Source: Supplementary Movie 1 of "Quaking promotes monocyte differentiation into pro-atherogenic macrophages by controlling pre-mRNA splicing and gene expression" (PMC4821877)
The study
The authors examine the RNA-binding protein Quaking (QKI) in human monocytes and macrophages, comparing cells with normal and reduced QKI in tests of RNA splicing, gene expression and cell behaviour.

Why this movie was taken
It is the control recording of a flow assay that imitates a vessel wall stripped of its endothelium. Human THP-1 monocyte-like cells stably carrying a non-targeting shRNA (sh-Cont, QKI not depleted) are perfused over a glass coverslip coated with type I collagen and then with platelet-rich plasma for 10 min. Cells were suspended at 4 million per ml in flow buffer and perfused for 5 min in total at 1 dyne per square cm. Single panel, greyscale transmitted light, no fluorescent marker. The frame interval and the part of the perfusion shown are not stated, no clock is printed, and the flow direction is not marked. Scale bar 250 µm.

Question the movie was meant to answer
How do control cells behave when they are carried by flow over this surface?

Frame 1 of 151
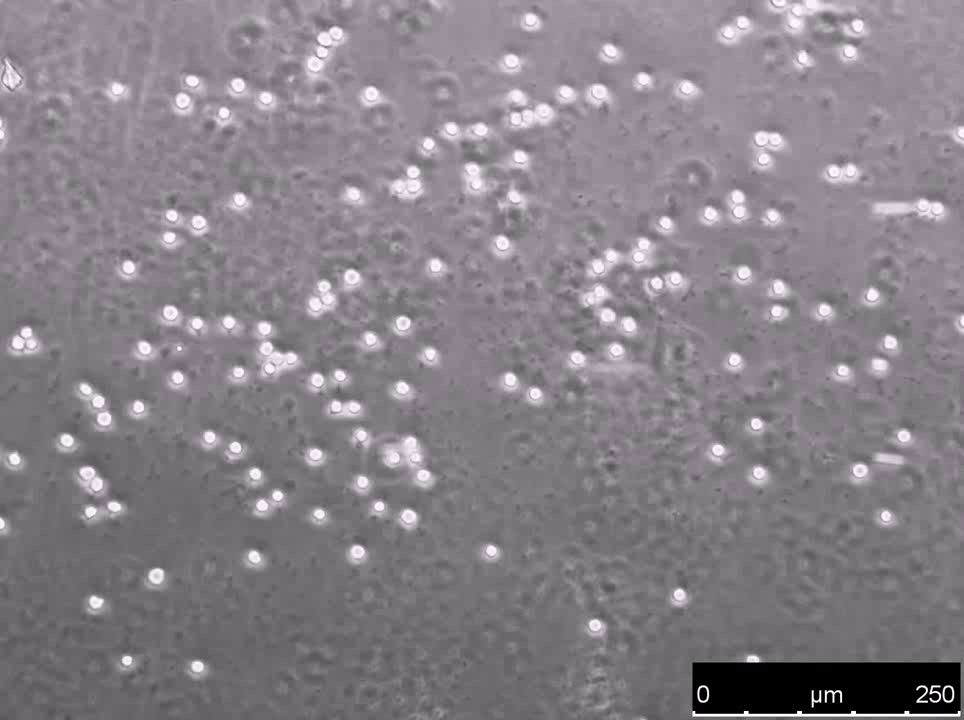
The system models a vessel wall that has lost its endothelium: collagen carries a layer deposited from platelet-rich plasma, and THP-1 monocyte-like cells with normal QKI flow over it. In other work, platelets bind exposed collagen through GPVI and integrin α2β1, become activated and display P-selectin. Monocytes tether to P-selectin through PSGL-1, with fast-forming, fast-breaking bonds that permit rolling, and integrins such as Mac-1 and VLA-4 can then hold them firmly. The assay asks how well control cells make these transitions against a shear of 1 dyne per square cm, as the baseline for QKI-depleted cells.

The surface has already captured well over a hundred cells, so this recording does not begin with a bare surface. Most cells are sharp and round, so they are stationary or moving slowly, and few if any have spread; one frame cannot separate arrest from slow rolling. A few blurred streaks are probably cells still carried in the stream, placing the flow axis across the field without revealing its direction. Many cells sit in pairs or small groups, perhaps because bound cells catch passing ones or because clumps arrived together. The fine mottling between them is probably the platelet deposit, though individual platelets cannot be identified.

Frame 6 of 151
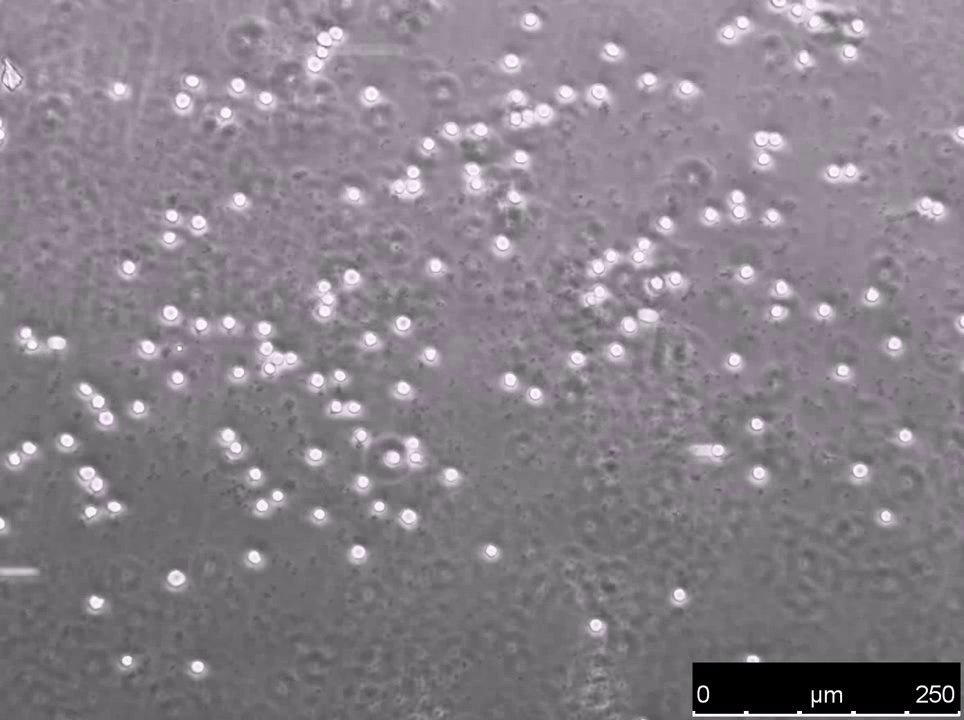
The captured THP-1 cells now separate into two behaviours. Most hold their positions against the shear and stay round, so their adhesion withstands the drag at least over this interval, while a minority creep along the surface. All clear displacements point the same way along the streak axis, toward the scale-bar side, which reveals the flow direction.

One cell leaves a tight trio and ends one to two diameters downstream; another slips past its neighbour by over two diameters, and a third comes to lie beside a stationary cell. This is probably rolling or brief release and recapture: selectin-type bonds break at the rear as new ones form ahead. Which receptors hold these cells cannot be seen. Groups are therefore partly transient, gaining and losing members.

One slightly blurred cell is gone, with a streak crossing its position, so it probably detached or was already moving. Other streaks mark much faster cells, weakly bound or unbound.

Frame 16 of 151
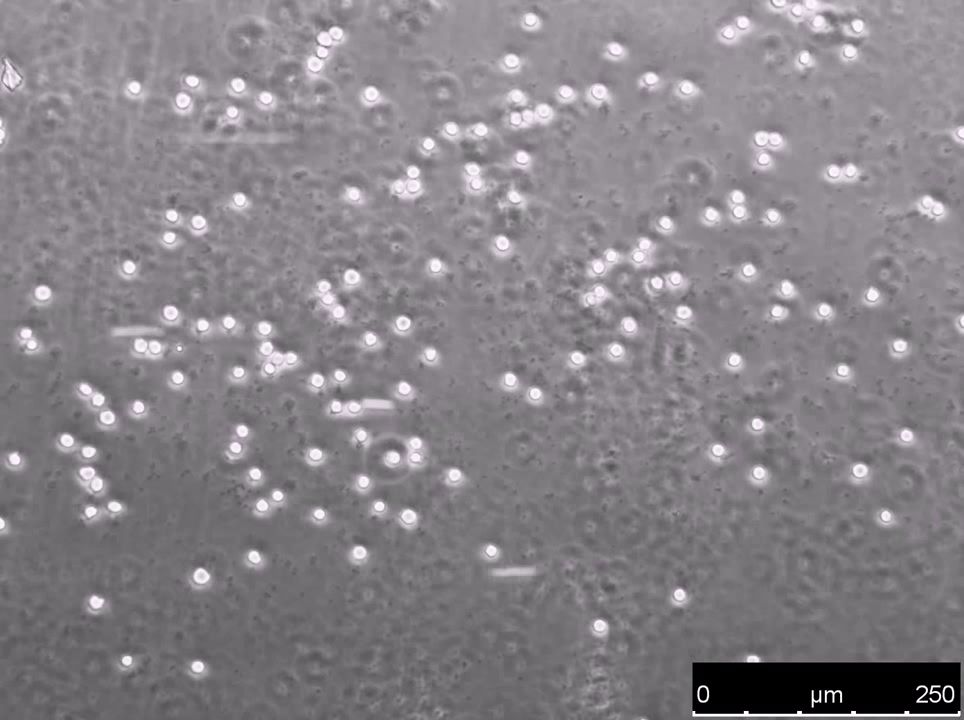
The THP-1 cells now show a graded range of attachment, and some change state as they travel. Most still hold their place, round and unspread. A few creep steadily by roughly one to two diameters, as expected if rear bonds break about as fast as front bonds form. Two cells move much faster, covering some 55 to 80 µm. One slows as it draws up beside a bound neighbour, while the other slips past one cell and almost stops next to a pair. This fits secondary capture, in which bound cells slow arrivals through direct contact or disturbed flow, though a stickier patch of platelets could do the same; lasting arrest is not yet shown.

Another cell rolls in from upstream, so the population is being replenished. Two streaking cells advance in large, nearly equal steps past bound cells without slowing, which favours unbound transport near the surface over tethering. The bound cells they pass are not dislodged.

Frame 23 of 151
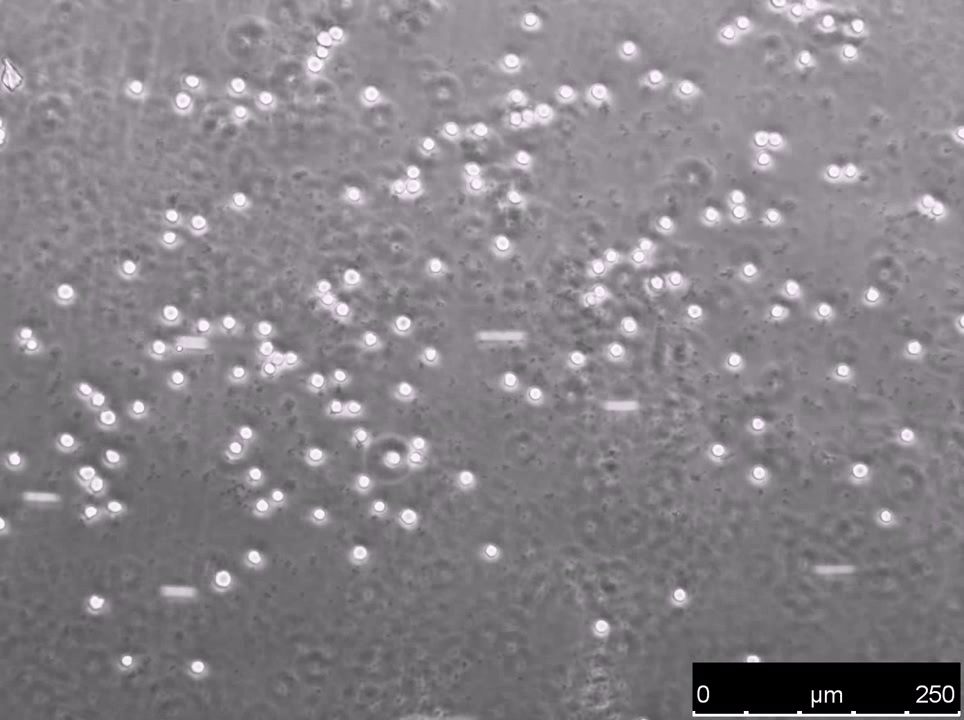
One captured THP-1 cell now appears to lose its hold, showing that attachment here can still be reversed. The rear member of a pair edges toward its partner, then is missing, and a streak lies just downstream. That streak is about as long as those of the slower cells in the stream, so the cell has probably detached fully rather than rolled faster; a passing cell is less likely, as none was seen approaching. Its partner barely shifts, so each cell's own bonds probably matter more than contact between them.

Another cell leaves a small group, blurs while moving and sharpens again after about 20 µm, as if its bonds briefly failed and re-formed. The cell that rolled in from upstream and one isolated cell each advance a similar distance. Most others stay round and in place.

Streaking cells keep their individual speeds past bound ones, probably because they travel at different heights in the shear gradient, untethered.

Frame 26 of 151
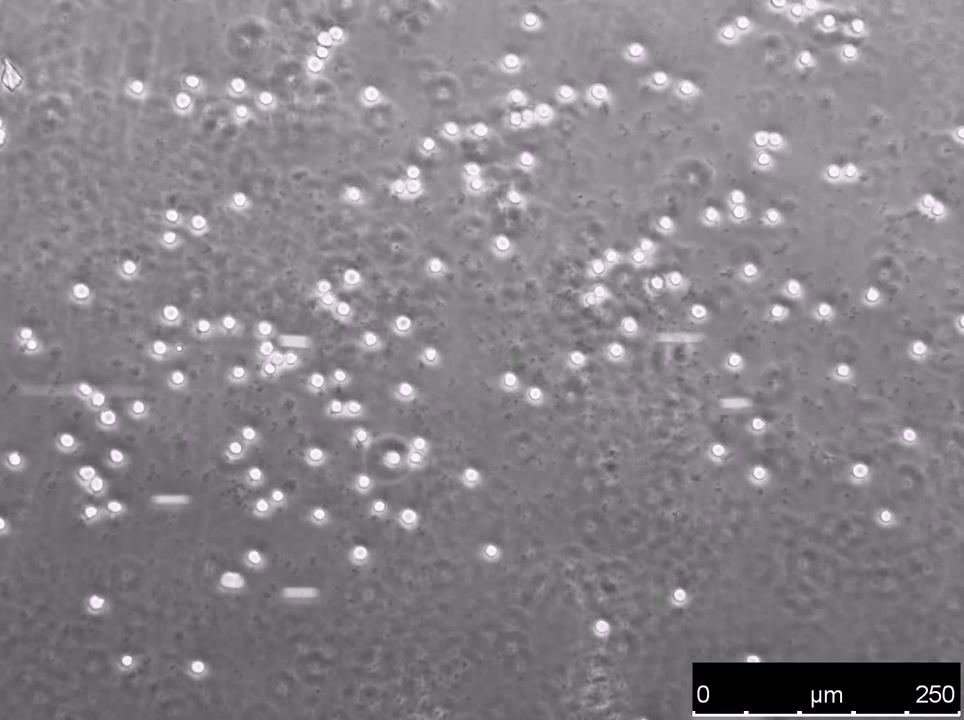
The captured THP-1 population stays mostly arrested, but the cell that lost its hold on leaving its partner is now fully released. It advances about 95 µm along the same flow line as a short streak, grazing a tight bound group without being stopped. That is close to the speed of the slowest cells in the stream, so few if any of its bonds can still be braking it, and it is probably travelling just above the surface.

The isolated cell near the upstream edge advances about 15 µm, roughly a cell diameter, yet stays sharp, which fits slow rolling. Several others creep by 4 to 8 µm. A cell that was sharp before is now smeared along the flow after a net shift of only about 10 µm, as if bonds had just failed; this is either the start of release or one jump in stop-and-go rolling.

The other streaking cells advance about 100 to 170 µm past bound ones, and none is captured. A new, fainter and much longer streak marks a still faster cell, probably higher in the shear gradient and beyond reach of the surface.

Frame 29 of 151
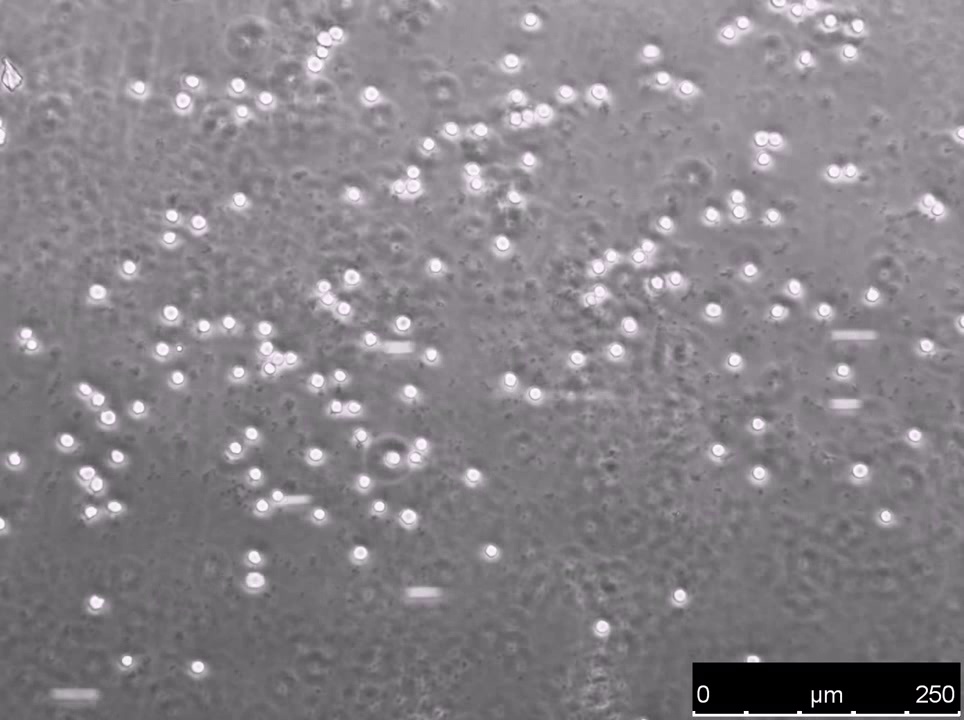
The cell that smeared at the previous time point did not detach. It advances about 20 µm and is again nearly round and sharper, now level with a stationary neighbour, so that smear was one jump in stop-and-go rolling, and two overlapping cells now look unlikely. Enough bonds probably re-formed to brake it, although slower flow near the neighbour could also contribute; firm arrest is not shown.

The isolated upstream cell covers another 15 µm or so, matching its last step, as expected if bond breakage and formation are nearly balanced. At least two other cells roll about as far and stay round, while most, including the tight groups, barely move. Neighbours under the same flow therefore differ in grip, perhaps through ligand number, integrin activation or local platelet density.

The slower streaking cells again advance about 100 to 165 µm, two passing close to bound cells without capture. A new streak upstream shows that the flow is still delivering cells.

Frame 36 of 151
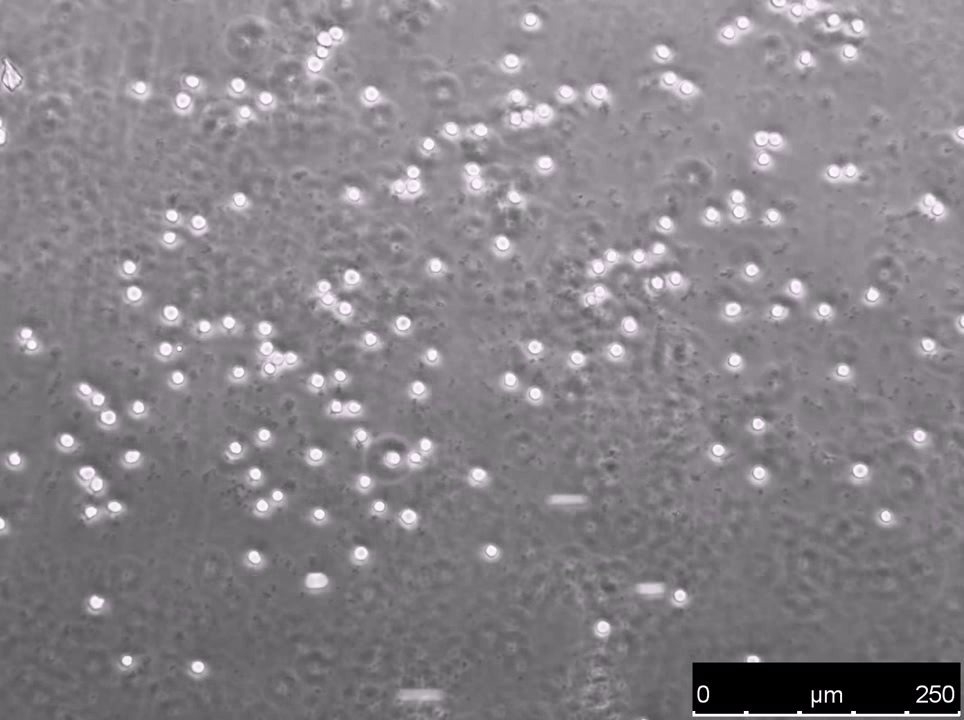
The THP-1 cell that broke away from its partner now appears to be recaptured, so one cell has gone from attachment to free transport and back. It advances about 90 µm as a streak, then only about 33 µm, and ends sharp and round some 350 µm downstream of where it let go. Its nearest bound neighbour is more than two diameters away, so it probably re-tethered directly to the platelet-collagen surface, perhaps through PSGL-1 and P-selectin. In other work, too, cells switch between rolling and free flow along a channel (PMC5663538). A freshly released cell probably stays close enough to the surface to bind again. Lasting arrest is not yet shown. Other streaking cells keep nearly constant steps of about 100 to 160 µm, so capture is selective.

The stop-and-go cell leaves its stationary neighbour and covers nearly 60 µm, slightly smeared, so its earlier braking was temporary. The isolated upstream cell does the reverse, moving about 25 µm and then only about 9 µm. Bond turnover thus varies within single rolling cells, while most of the captured population holds.

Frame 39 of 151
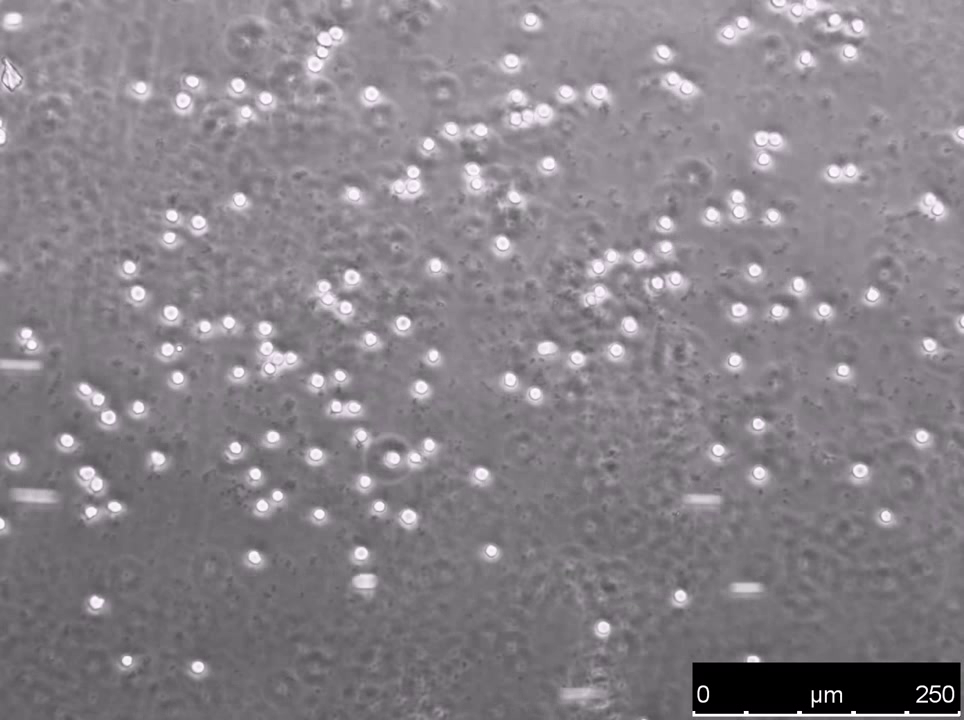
The recaptured THP-1 cell has not arrested: it slips about 11 µm and smears, so some of its new bonds have probably already failed. Release and re-braking are both still possible.

Most of the captured population holds, and none of the bound cells clearly detaches. The stop-and-go cell covers another 45 µm, still smeared as it draws level with a second bound cell, so nearness to bound cells does not reliably brake it. The isolated upstream roller instead almost stops, moving only about 3 µm. A different cell, which rolled in early from the upstream edge and had been nearly still, jumps about 24 µm. Rolling cells thus change grip independently under the same flow, as expected if each is held by a few bonds that break at random.

Streaking cells advance about 90 to 150 µm without capture. The slowest passes so close to a bound cell that their outlines should overlap, yet neither is deflected, so it probably passed over it. Two new streaks and a short smear upstream show continued delivery.

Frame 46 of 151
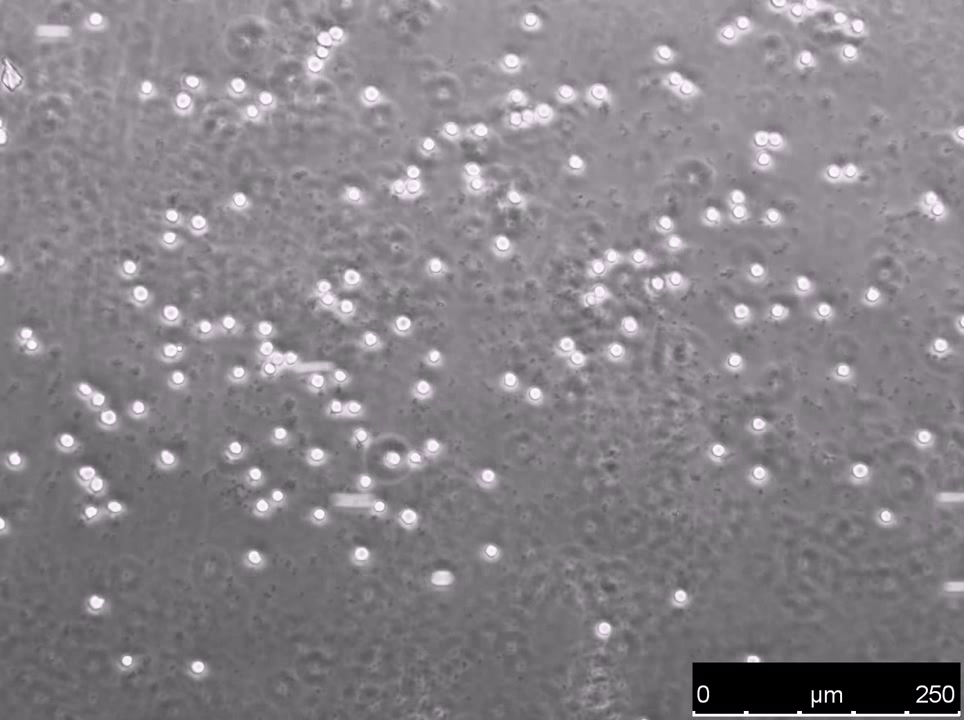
The THP-1 cells now mostly gain grip, with three moving cells slowing. A slightly smeared cell that entered at the upstream edge advances about 50 µm, then about 30 µm, and ends round and sharp with no bound cell within several diameters. This fits tethering directly to the platelet-collagen surface, probably through selectin-type bonds, although it may still be rolling.

The recaptured cell, smeared at the last time point, is not lost again. It rolls about 18 µm, rounds up beside a bound cell and then barely moves, so its return to the surface holds; contact or sheltered flow may have helped it brake. The stop-and-go cell leaves its second neighbour, yet its steps shrink from about 45 to 27 µm in open space, so the surface alone can probably slow a cell too.

Another cell rolls evenly, about 12 µm per step. Streaking cells still advance about 95 to 155 µm, one grazing a tight cluster uncaptured, and no bound cell clearly detaches.

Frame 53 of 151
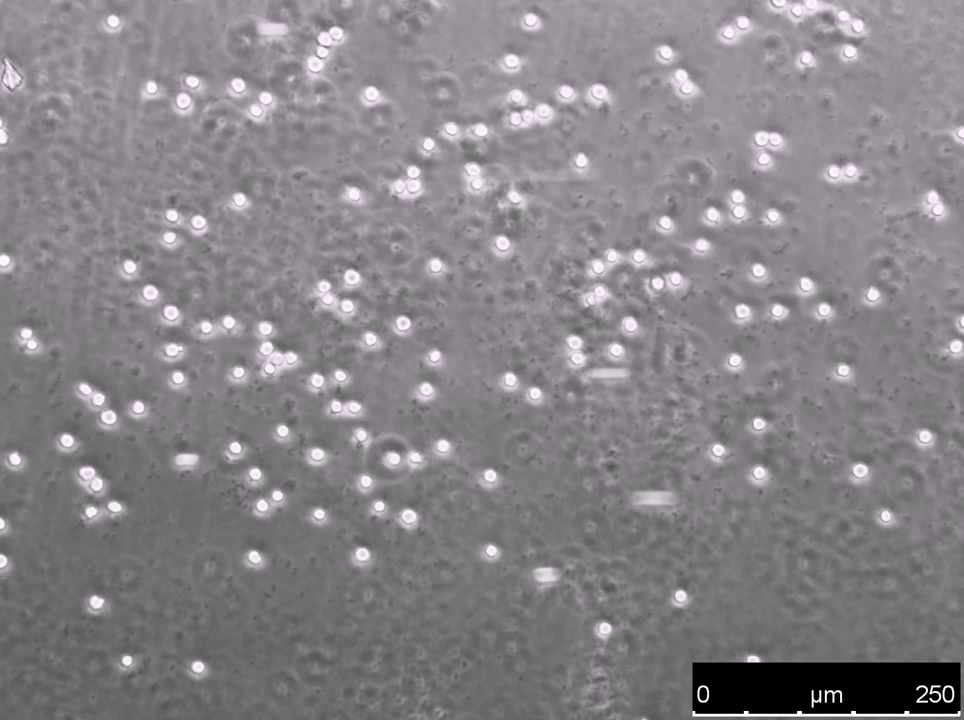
The THP-1 cells mostly keep their grip, but some bonds still turn over. A cell near the upstream edge, the one just tethered, creeps about 16 µm while staying round: capture slowed it to rolling without arresting it. Another cell leaves its bound neighbour and advances about 25 µm yet remains sharp. A previously round, isolated cell barely moves, then advances roughly 16 µm and smears, so its bonds have probably just failed; re-braking is still possible. In two pairs the upstream member slides forward while its partner holds, again suggesting that each cell's own bonds set its grip.

The stop-and-go cell loses the grip it had just regained: its steps rise from about 26 to nearly 50 µm, twice, and it passes two diameters from a bound cell without slowing. It moves faster than the other rollers but slower than the streaming cells, so it is probably held only by brief tethers. Streaking cells cover about 100 to 140 µm, and a long faint streak, probably one cell, covers roughly 480 µm, consistent with a higher position in the shear gradient. None is captured, but a new round cell appears at the upstream edge.

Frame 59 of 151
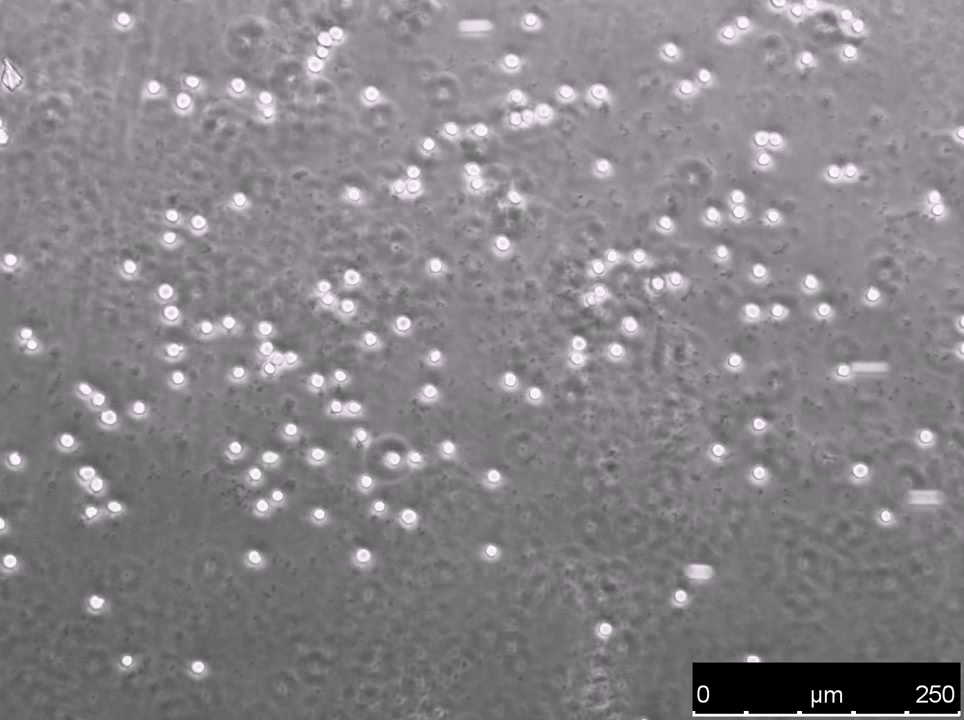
One rolling THP-1 cell slips and then partly recovers without leaving the surface. It is the isolated cell that had just smeared: it jumps about 47 µm to draw level with a bound cell, almost touching it, then about 31 µm, and ends nearly round beside another. It rolled in early and has been on the surface since, so this is re-braking of an attached cell rather than a new capture. Contact, slower flow near bound cells or a stickier platelet patch could all have helped.

The stop-and-go cell goes the other way. It speeds up to about 72 µm per step, twice, as a short streak, so it is probably close to losing its last bonds. Proximity does not guarantee capture either: a streaking cell crosses close past one bound cell and reaches another, yet keeps steps of about 120 to 130 µm.

One pair separates as the upstream member rolls past its stationary partner, so its own bonds again seem to set its grip. Two isolated cells slow from about 14 µm to 4 to 7 µm, while another speeds up from about 3 to 12 µm. Most others hold.

